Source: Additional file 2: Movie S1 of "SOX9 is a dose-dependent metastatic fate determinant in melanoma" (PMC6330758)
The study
The authors change the levels of the transcription factors SOX9 and SOX10 and the scaffold protein NEDD9 in human melanoma cell lines, by knockdown or overexpression, and test growth, invasion, metastasis and migration.

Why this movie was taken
It is the control in a set of five wound-healing movies, one per treatment. Human A375 melanoma cells (also called A375M in the paper) carry a scrambled, non-targeting shRNA and Lifeact-mCherry (red), which labels the actin cytoskeleton and so shows cell shape. Brightness differs between cells. A gap of about 1 mm was scratched in a nearly confluent layer with a pipette tip; the wound edge is not marked in the frames. Single panel, widefield fluorescence, 10X objective according to the methods, one image every 5 min for 450 min (90 frames). No clock is printed. The white bar has no printed length; the matching figure gives 50 µm.

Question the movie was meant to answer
What shape do control cells take, what happens at their edges, and how do they move, if at all, near a scratch wound?

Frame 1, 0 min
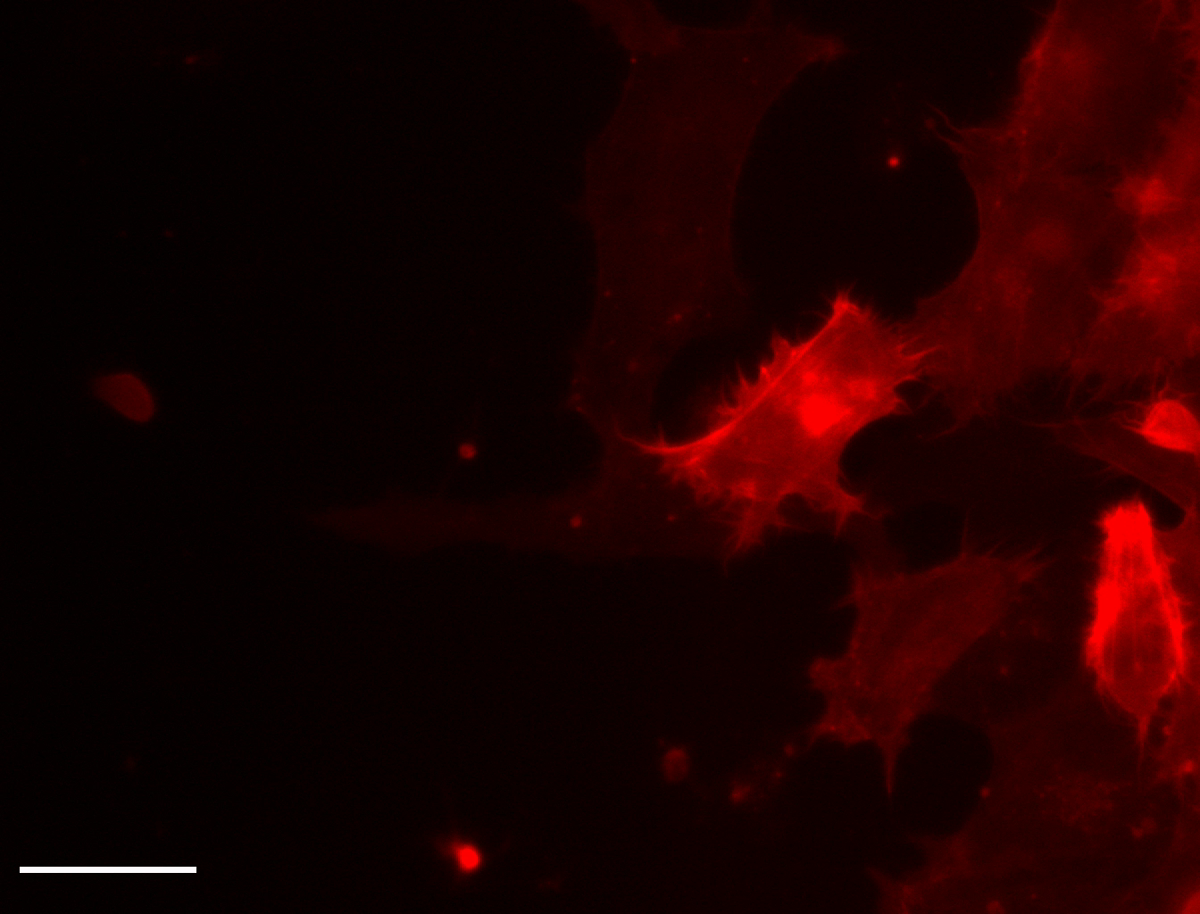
These A375 melanoma cells move by remodelling actin: filaments assembling at the front push out lamellipodia and filopodia, adhesions grip the substrate, and myosin-driven contraction of stress fibres pulls the body and rear along. Scratching the layer frees cells from neighbours on one side, so they can spread or migrate into open space. Lifeact-mCherry binds filamentous actin and so reports both outline and bundles, although differing expression makes brightness a poor guide to actin content between cells. With a non-targeting shRNA, SOX9, SOX10 and NEDD9 should remain near their normal levels, so this movie sets the baseline for shape, edge activity and movement.

The cells are already spread and adherent, in a loose, gappy margin facing mostly empty substrate; the field is only about 340 µm wide, so it can hold just part of the 1 mm wound. The brightest cell near the margin carries a thick actin bundle along one edge, with short spikes around it, suggesting tension between anchored points. A tapered cell deeper in the layer has lengthwise stress fibres and a thin tail, while a faint, long process reaches into the gap. Spikes could be filopodia or retraction fibres; a single frame cannot show which, or which way any cell is heading.

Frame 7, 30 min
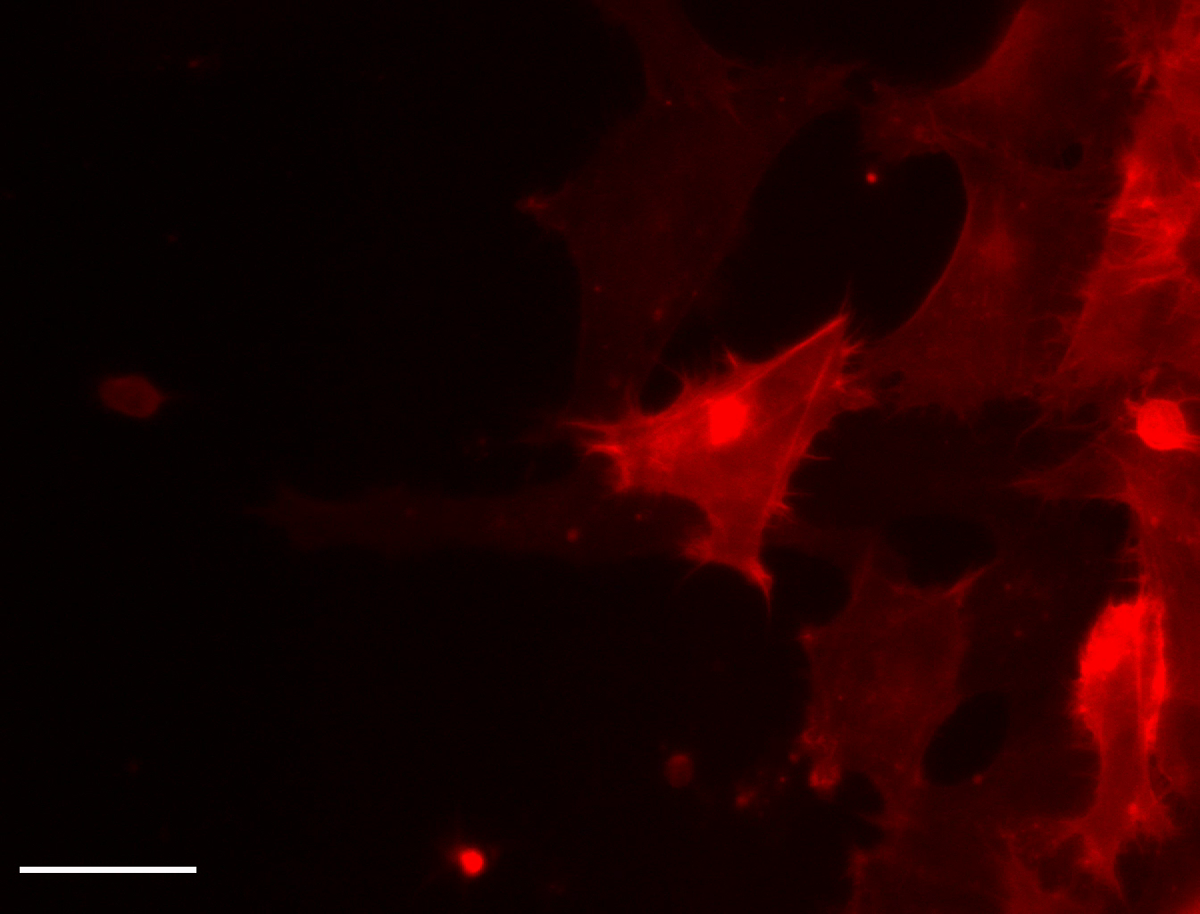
The control cells are actively crawling, each polarising in its own direction. The brightest margin cell moves toward the gap: a compact bright body inside it, probably a cluster of labelled material rather than the nucleus, which Lifeact is not expected to mark, shifts about 26 µm in 30 min, while its front broadens and then sends out a spiky, actin-rich tip. Its opposite side draws in, leaving short spikes that are probably retraction fibres. Straight actin bundles now span its concave sides, suggesting myosin tension between three anchored corners. The faint process and the dim cell beside the gap also protrude into open space.

The tapered cell instead travels along the layer. The thin "tail" I noted earlier proves to be its front, which lengthens while the opposite end stays put until 25 min; that end then pulls in roughly 25 µm within 5 min. Slow extension followed by abrupt recoil suggests that tension built until rear adhesions released, so motility here is not all wound-directed.

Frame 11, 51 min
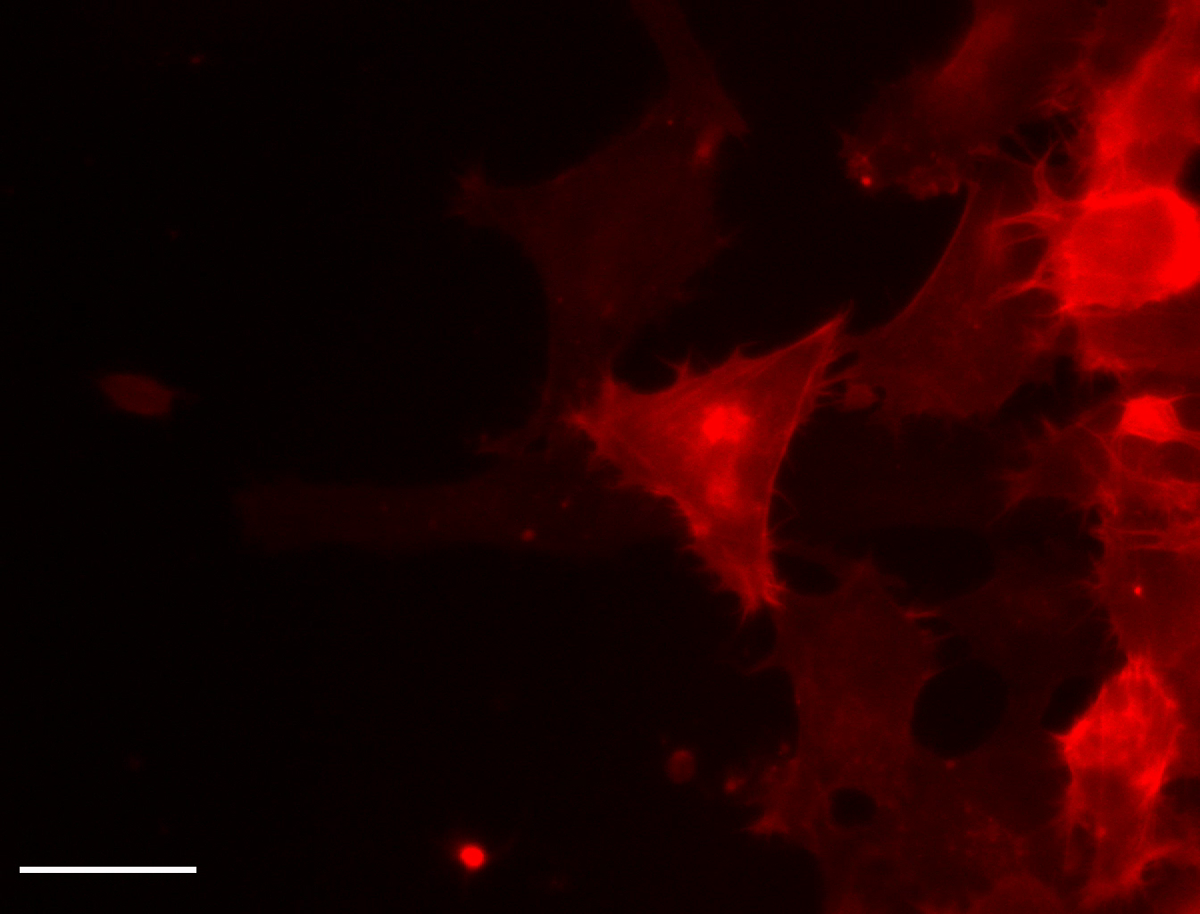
Crawling proves intermittent and unsynchronised. The brightest margin cell has paused: its central bright region barely moves, while its spiky edges become a cleaner triangle spanned by actin bundles. Adhesions at the corners probably balance the contractile pull.

The dim cell above it still advances, its front reaching about 17 µm farther into the gap. Its trailing arm loses contact with a neighbour deeper in the layer by about 46 min and draws back, so cells here can leave individually rather than as a sheet. The tapered cell keeps moving along the layer, its rear drawing in and its body becoming shorter and broader.

Deeper in the layer, a strongly labelled cell pushes finger-like, actin-rich projections toward the gap, apparently over or under a dim neighbour. They lengthen from 40 min, so they are not simply retraction fibres. By 51 min its body is compact and bright, probably thicker from contraction; early mitotic rounding is possible but unproven.

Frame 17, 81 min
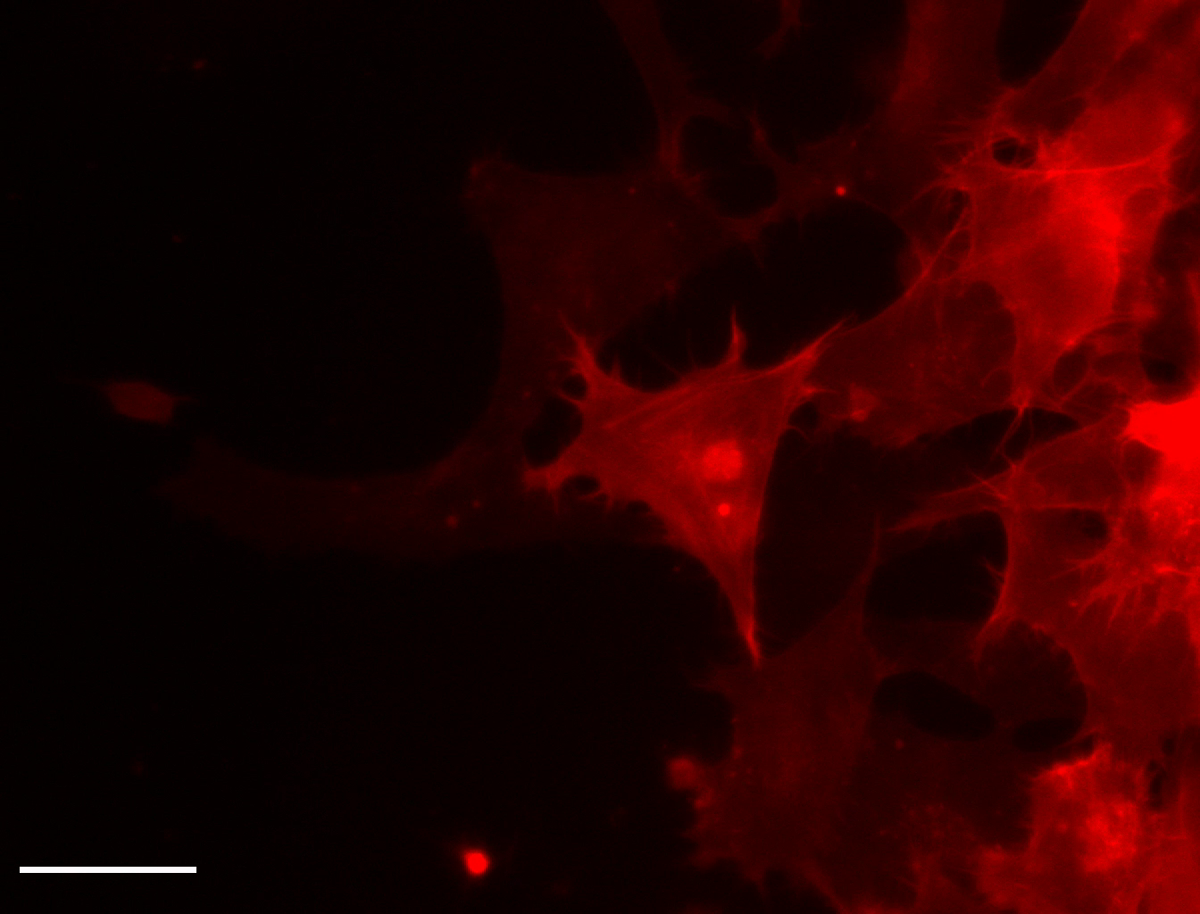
The compact cell deeper in the layer flattens again without dividing, so the mitotic rounding I raised at 51 min is not supported; a transient contraction fits better. From 56 min its rounded body loosens, dims as it probably thins, and by 81 min is a broad sheet with long arms, extending gapward over or under its dim neighbour.

The brightest margin cell is still nearly stationary, its central region shifting only about 10 µm along the layer, but its edges stay active. Its broad lower arm narrows into a taut point, and new spikes reach about 10-15 µm beyond its old outline by 81 min. Concave arcs between them suggest contraction between adhesive anchors, so protrusion and tension coexist without net migration.

Other cells do advance: the faint process extends about 24 µm into the gap, and a dim cell below moves gapward, drawing its rear into a thin tail. Migration remains individual and uneven.

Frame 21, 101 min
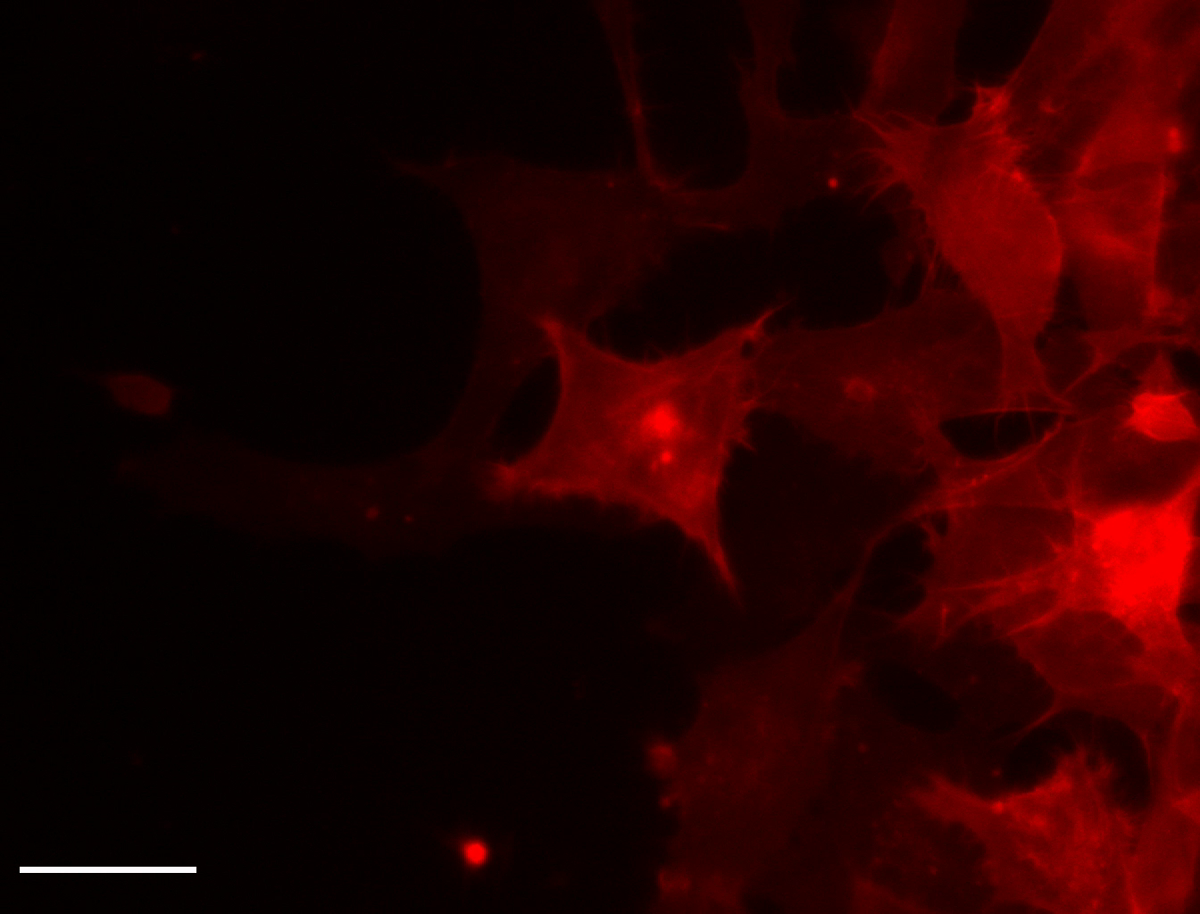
The brightest margin cell ends its long pause and crawls toward the gap again, its central region moving about 19 µm in 20 min. Its gap-facing corner advances about 10 µm, while the taut lower arm shortens by roughly 16 µm and several upper spikes disappear. The balance between anchored corners has therefore broken, probably because rear adhesions released as the front gained grip.

Deeper in the layer, a strongly labelled cell slides gapward off its neighbour. The broad sheet there resolves by 101 min into a compact body with a spiky front and a narrow, tethered rear. Some of the earlier brightness was thus two overlapping cells, so brightness alone was poor evidence of thickness. The very bright cell at the field edge also moves its body inward.

The faint process's tip extends about 10 µm, but particles within it move about 22 µm, suggesting that its contents are following. More cells now head gapward, still individually.

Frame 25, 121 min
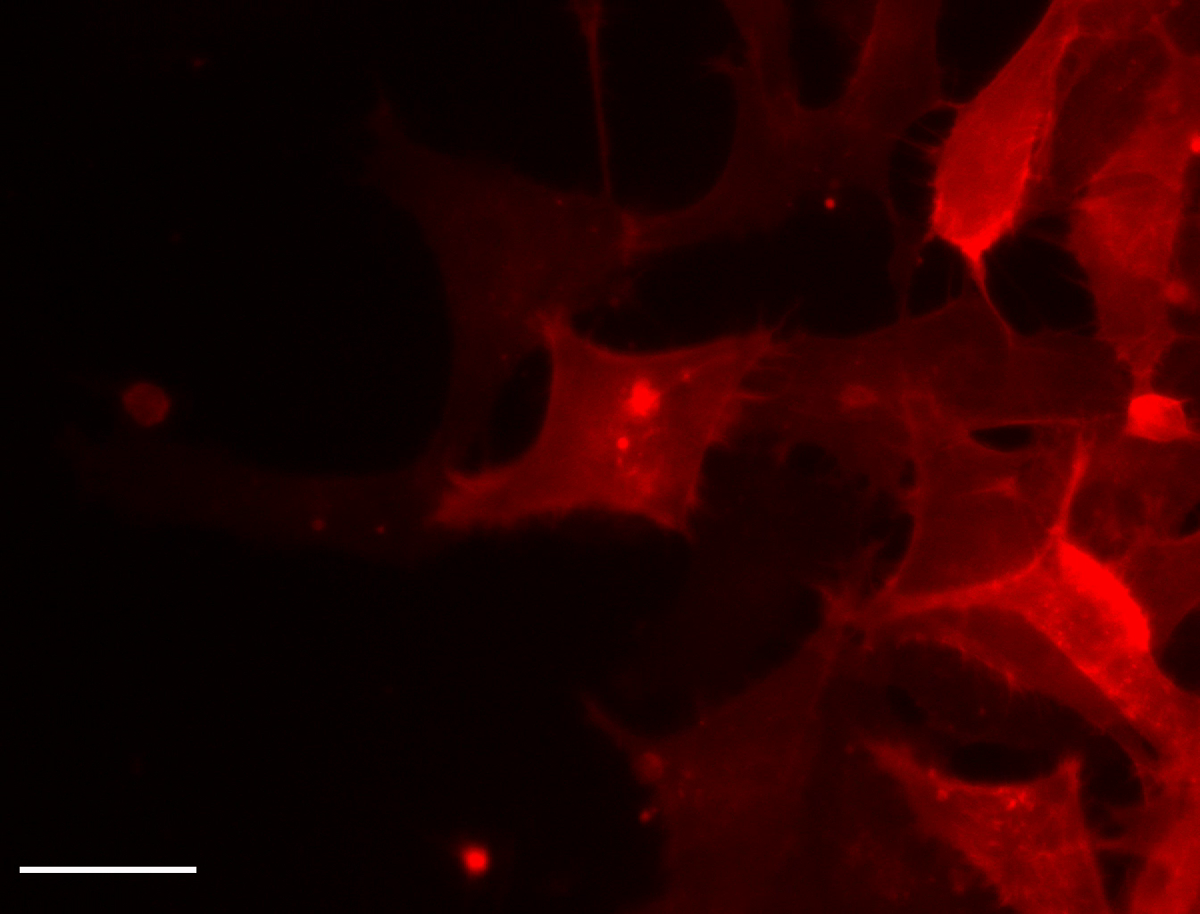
Control cells continue to crawl individually, but each can change direction. The strongly labelled cell that slid off its neighbour now abandons its gapward course. Its spiky, gap-facing edge draws back about 17 µm while the body lengthens along the layer. Between 111 and 116 min its opposite tail recoils and the body abruptly becomes compact and brighter, consistent with myosin contraction breaking weakened adhesions; the tail then thins to a strand. The brightening probably reflects thickening, though reduced overlap complicates that reading.

The very bright cell near the field edge replaces several fingers with one broad gapward arm and a second arm along the layer. The concave edge between them suggests tension, as its body moves inward about 15 µm. The brightest margin cell advances its gap-facing corner about 19 µm and absorbs its lower arm, but its centre shifts only about 8 µm. The dim cell below loses its long rear tail and extends a new spiky tip gapward.

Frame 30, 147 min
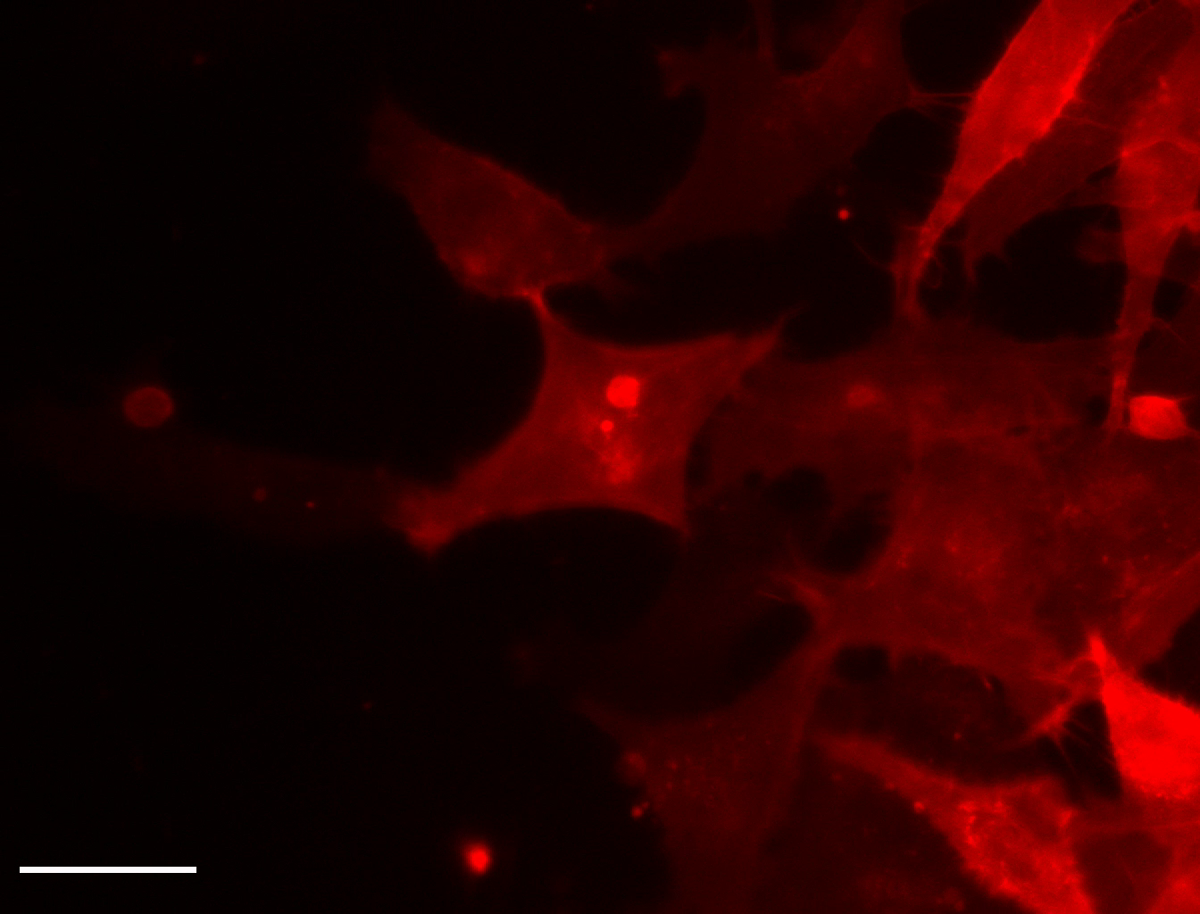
Two control cells lose anchorage abruptly, again suggesting that myosin tension builds until adhesions give way. The very bright cell near the field edge reverses the gapward course I described at 121 min: both of its arms thin by 126 min, the gapward one withdraws by 131 min, and the body is compact. Its body ends roughly 40 µm back along the layer, exposing a thin, spread neighbour. By 147 min a spiky protrusion reaches gapward at its edge from a second neighbour, which carries stress fibres, so a retreating cell leaves room that others enter.

The dim cell above the brightest margin cell keeps its long lower arm, already narrowing, until 142 min. Within the next 5 min the arm recoils about 50 µm and the body shortens and brightens, probably by thickening, while the gap-facing tip barely moves. The rear released; the front held.

The faint process advances at least 20 µm as its particles move 18-21 µm, supporting whole-cell translocation, and it reaches a small bright body lying in the gap, probably a cell fragment. Below the brightest margin cell, which creeps only about 6 µm, a very dim, thin cell slides out of the layer, its front gaining roughly 30 µm into the gap.

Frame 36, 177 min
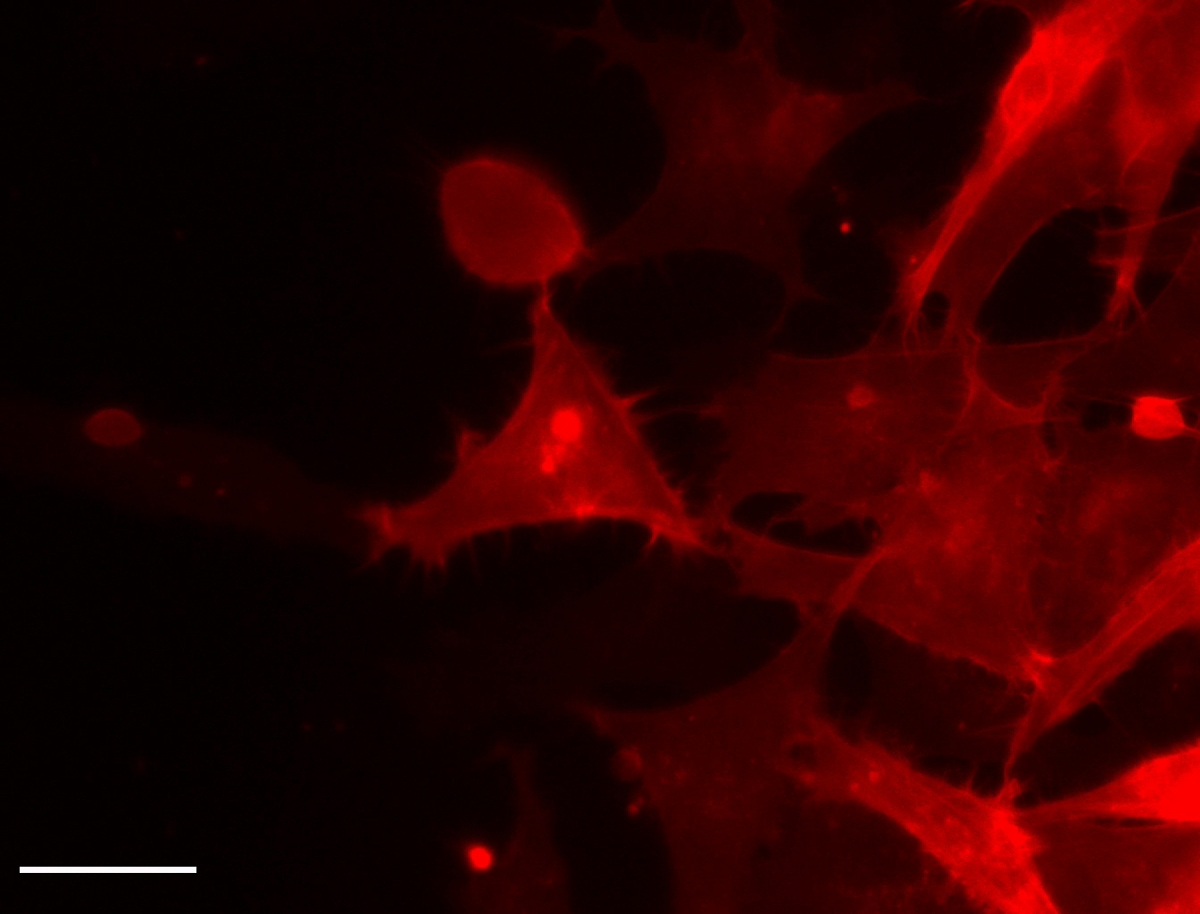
The dim cell above the brightest margin cell now loses its front as well. Between 157 and 162 min its gap-facing tip recoils about 25 µm, and the body becomes a smooth, brighter oval, probably thicker, held by fine strands to its neighbours. The front that held at 147 min has therefore released too. Mitotic rounding would fit, but contraction with failed adhesion could look the same; only division would settle it.

The brightest margin cell advances again, its bright internal body moving about 18 µm. Its deeper upper arm withdraws over 15-20 min, leaving spikes that are probably retraction fibres, while the front gains about 11 µm: gradual release, not a snap.

The stress-fibre-bearing neighbour extends along the layer, while the very bright cell's upper tip withdraws to a thread and a separate arm grows gapward. Particles in the faint process again advance 21-25 µm, and from about 162 min the small body it had reached begins to move gapward with it, so the cell has probably picked it up. The dim, thin cell spreads about 30 µm farther into the gap.

